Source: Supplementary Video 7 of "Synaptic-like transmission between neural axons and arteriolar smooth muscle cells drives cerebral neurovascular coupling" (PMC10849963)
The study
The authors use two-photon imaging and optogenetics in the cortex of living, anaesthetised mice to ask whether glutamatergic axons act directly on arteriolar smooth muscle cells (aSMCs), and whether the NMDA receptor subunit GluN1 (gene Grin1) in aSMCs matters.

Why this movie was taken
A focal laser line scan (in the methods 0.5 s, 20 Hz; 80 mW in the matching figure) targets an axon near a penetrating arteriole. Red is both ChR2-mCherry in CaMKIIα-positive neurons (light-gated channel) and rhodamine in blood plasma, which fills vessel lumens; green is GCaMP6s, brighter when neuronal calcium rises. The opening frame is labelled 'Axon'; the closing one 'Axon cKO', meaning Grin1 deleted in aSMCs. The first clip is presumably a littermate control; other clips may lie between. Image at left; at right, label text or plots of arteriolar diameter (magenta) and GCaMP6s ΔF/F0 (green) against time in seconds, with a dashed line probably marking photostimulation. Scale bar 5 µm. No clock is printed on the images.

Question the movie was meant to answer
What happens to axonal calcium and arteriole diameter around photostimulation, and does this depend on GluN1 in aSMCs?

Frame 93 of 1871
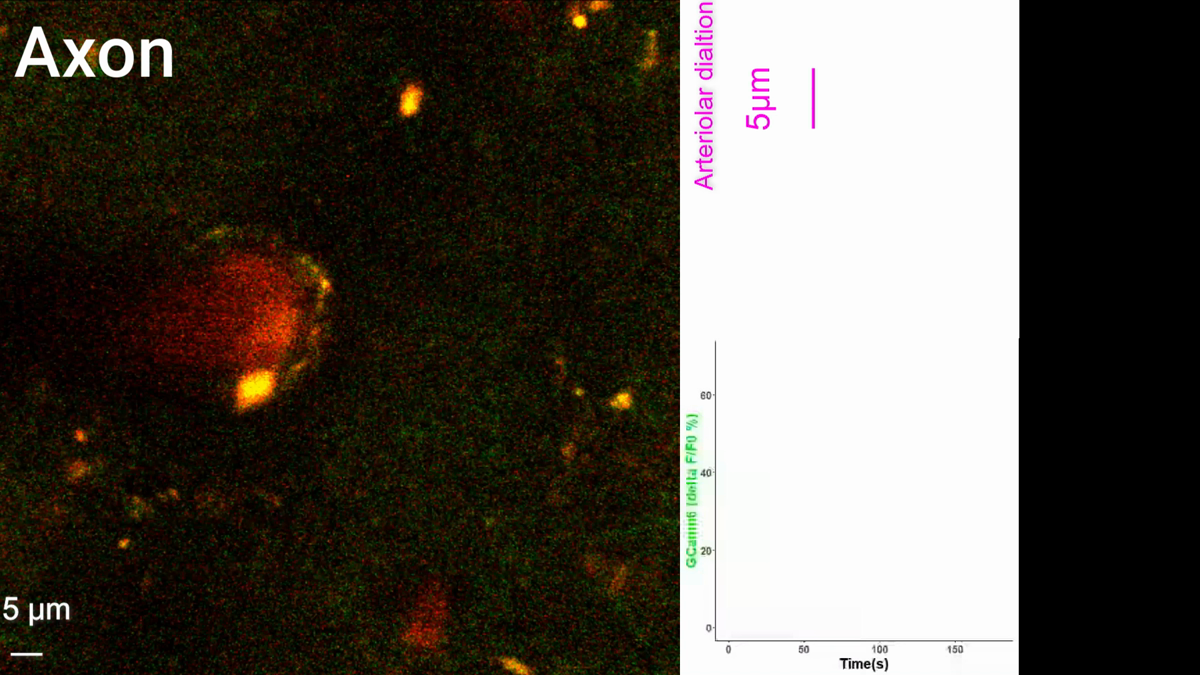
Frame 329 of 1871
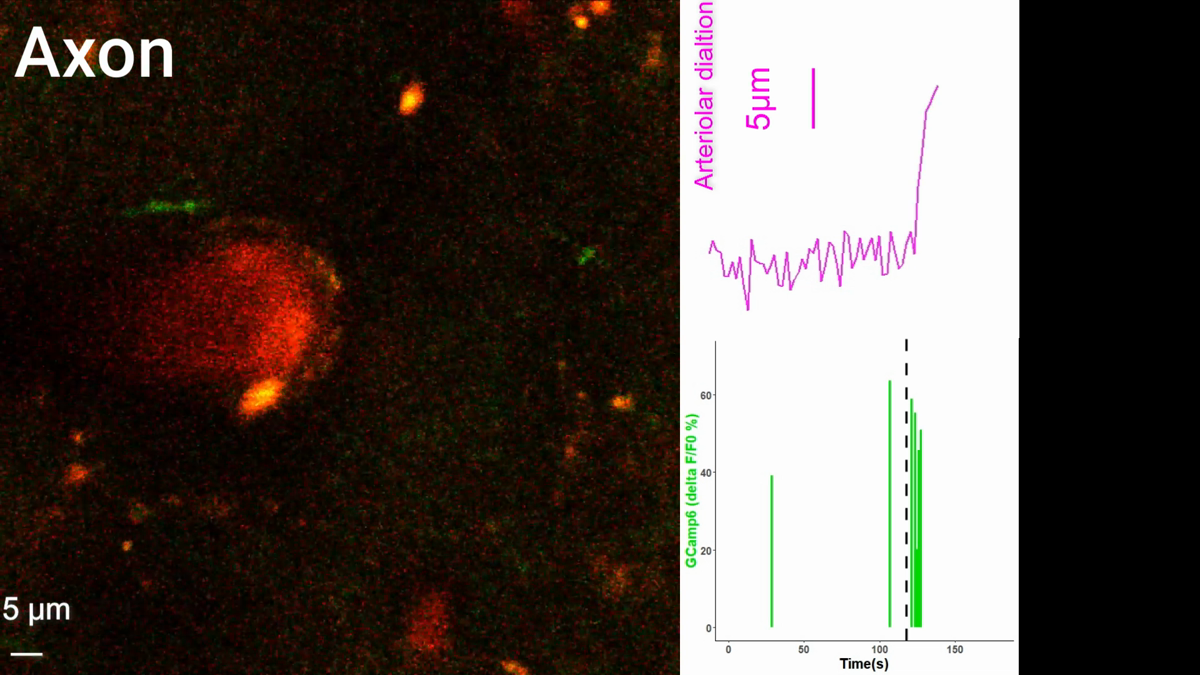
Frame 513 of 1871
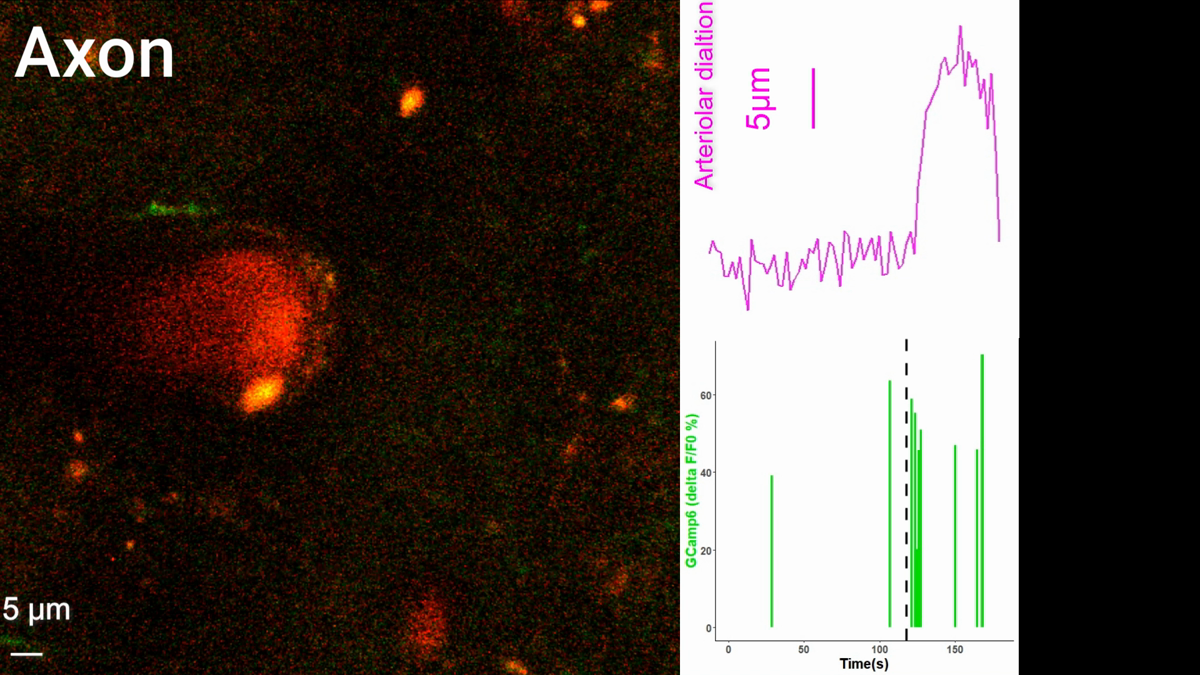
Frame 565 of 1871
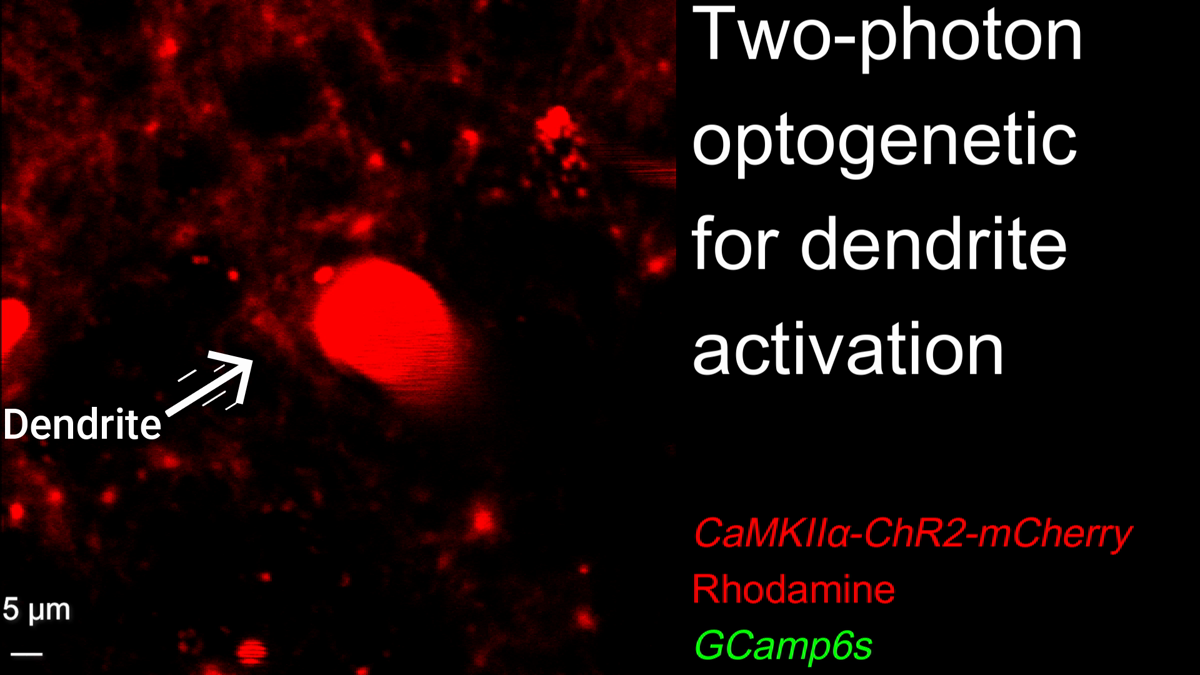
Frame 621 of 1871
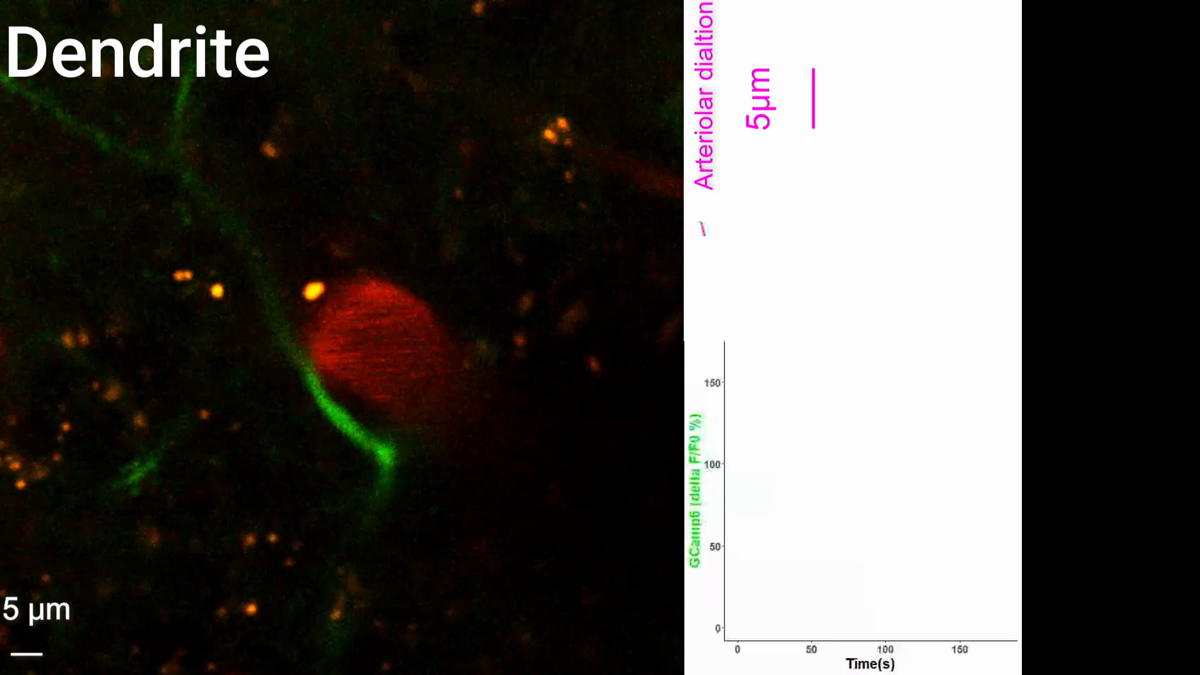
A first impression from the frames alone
The arteriole regains tone while the driving axon is still calcium-loaded and firing its largest plotted event. Seen: the axon stays GCaMP6s-bright to the end. Late events are plotted near 148, 162 and 167 s, the last (about 70%) being the largest of the clip. Even so, plotted diameter collapses within roughly 10 s to near baseline, and the lumen gives back half to two-thirds of its gain. Axonal calcium therefore predicts dilation early but not late. Inference: the link downstream of axonal calcium may switch off through vesicle depletion, NMDA receptor desensitisation or muscle refractoriness, or an active constrictor may be recruited. The collapse looks almost as steep as the rise, which suits active constriction better than slow passive washout.

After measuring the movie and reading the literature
Arteriole narrows again while its axon stays bright
In the one filmed artery that clearly widened after a light pulse, the artery gave back half to two-thirds of its widening while the nearby nerve fibre stayed bright, but the paper's own summary plot already shows the same pattern and a bright fibre does not prove that it was still releasing transmitter.

What decides the mechanism could not be tested: the movie has no glutamate sensor, no muscle calcium, no second pulse and no frames beyond about a minute after the pulse. What can be said concerns one arteriole, the only one of four clips with a clear dilation.

After a half-second pulse on one axon, the neighbouring penetrating arteriole widened by about 19% and then gave back half to two-thirds of that before the clip froze. Distant landmarks hardly moved, so focal drift is a poor explanation. The axon was dark in the first frame after the pulse, then brighter than every quiet pre-pulse frame in 20 of 20 sampled frames. It was 24% brighter during the narrowing than during the plateau, while static spots changed by 0.91-1.01. Slight refocusing in depth remains possible.

Parts of the description need narrowing. The image is held still after about frame 377-381, so later brightness is a picture. The plotted line falls almost to baseline, but the lumen was still about 7% wide. The late fall is nevertheless fast in the pixels, mostly within about 10 s. That corrects my earlier view and leaves active constriction open, although no undershoot was recorded. The diameter bar marked 5 µm probably means 5%.

The 'largest event' is weaker than it looks. The axon shows a plateau with modest steps, and one of the three late bars has no clear step. I infer that bars are increments on a moving baseline. Sustained GCaMP brightness does not show sustained release. The authors excluded data with constant-brightness, denatured GCaMP. The dark first frame and a similar spontaneous event favour real calcium. The dendrite in the same movie returned to baseline quickly, so persistence is not a general imaging effect.

The paper already plots the dissociation: in Fig. 5i the control diameter trace returns to baseline while event bars continue. Its legend gives 7 sets from 5 mice without saying if that is per condition. Passages I read do not discuss it. The nearest outside result is dilation followed by NPY-mediated constriction after brief stimulation. What remains new is the raw plateau in this one axon.

Best reading: a brief trigger, a self-limited dilation, and an unreliable late calcium readout (about 60%). Downstream switch-off is about 17%, active constriction about 12%, and laser-altered axon about 10%. The other movies opened could not test it.

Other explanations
1. Downstream switch-off while release is driven (vesicle depletion, NMDA receptor desensitisation, muscle refractoriness): about 17%. Test needed: glutamate sensor, muscle calcium and a second pulse; none available. For: bright and slightly rising axon as the vessel narrows; in Fig. 7c one raw aSMC current appears to decline while 10 mM glutamate is still on (cultured cell, very high dose). Against: repeated NMDA puffs with washing gave repeated currents.
2. Active constriction (for example NPY from recruited interneurons): about 12%. Test needed: frames past baseline or Y1 block; none available. For: the late pixel fall is fast (about 10 s); dilation then NPY-Y1 constriction is published (PMC4933561); the paper's own 2P optogenetic spreading depolarisation constricts arterioles (Fig. 7a,e). Against: no undershoot in the clip; no sign of a spreading depolarisation wave across the field.
3. Laser-altered axon (denatured GCaMP or photodamage) beside a transient dilation: about 10%. Test needed: later recovery of the axon; none available. For: near-constant brightness (CV 0.13 against 0.05-0.11 for static puncta); the Reporting Summary excluded data where GCaMP6 was denatured and stayed constant; photodamage raises tissue fluorescence (PMC4208781). Against: dark in frame 301, beaded shape, similar spontaneous event at frame 225 (46.5), later rise.
4. Focal drift or rescaling as the fall: under 5%.
5. Direct photodilation (PMC5290324) could add to the dilation; the ChR2-negative control in Fig. 5l argues against it.

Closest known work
PMC10849963 (source, opened in passages): nearest. Same experiment; the fall with continuing events is plotted in Fig. 5i; mechanism not discussed in passages read.
PMC4933561 (opened in passages): brief optogenetic or sensory stimuli give dilation then constriction, the latter NPY-Y1 mediated. Differs: many neurons, shorter time course, true undershoot, no single-axon calcium.
PMC12017770 (opened in passages): strong pyramidal photostimulation in slices gives vasoconstriction over minutes; somatic calcium decays for tens of seconds without significant recurrent spiking. Differs: slices, somata.
PMC5290324 (opened in passages): light alone dilates arterioles reversibly in naive mice. Differs: no opsin, mostly visible light.
PMC4208781 (opened in passages): multiphoton photodamage raises fluorescence. Differs: unlabelled tissue, picosecond laser.
PMC9780254 (abstract only): sustained stimulation gives progressive late dilation, the opposite late behaviour.
Left as new: only the raw plateau and its 24% late rise in this one axon, which the event-bar plots hide.

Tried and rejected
Fixed-threshold lumen area was rejected because display gain rises after the pulse; half-maximum edges replaced it. The x=240 section failed in many early pre-pulse frames, so its baseline uses late frames. A scan for green transients elsewhere was swamped by puncta noise and cut off in print. The cKO axon search box picked up the white arrow and caption in frames 1753-1781, ignored. My earlier statement that the plot exaggerates the steepness was withdrawn after a check. The rank test of early against late axon brightness (p = 4e-5) treats frames of one axon as independent, so it is not evidence beyond this axon. Literature searches found no closer paper on single-axon decoupling.

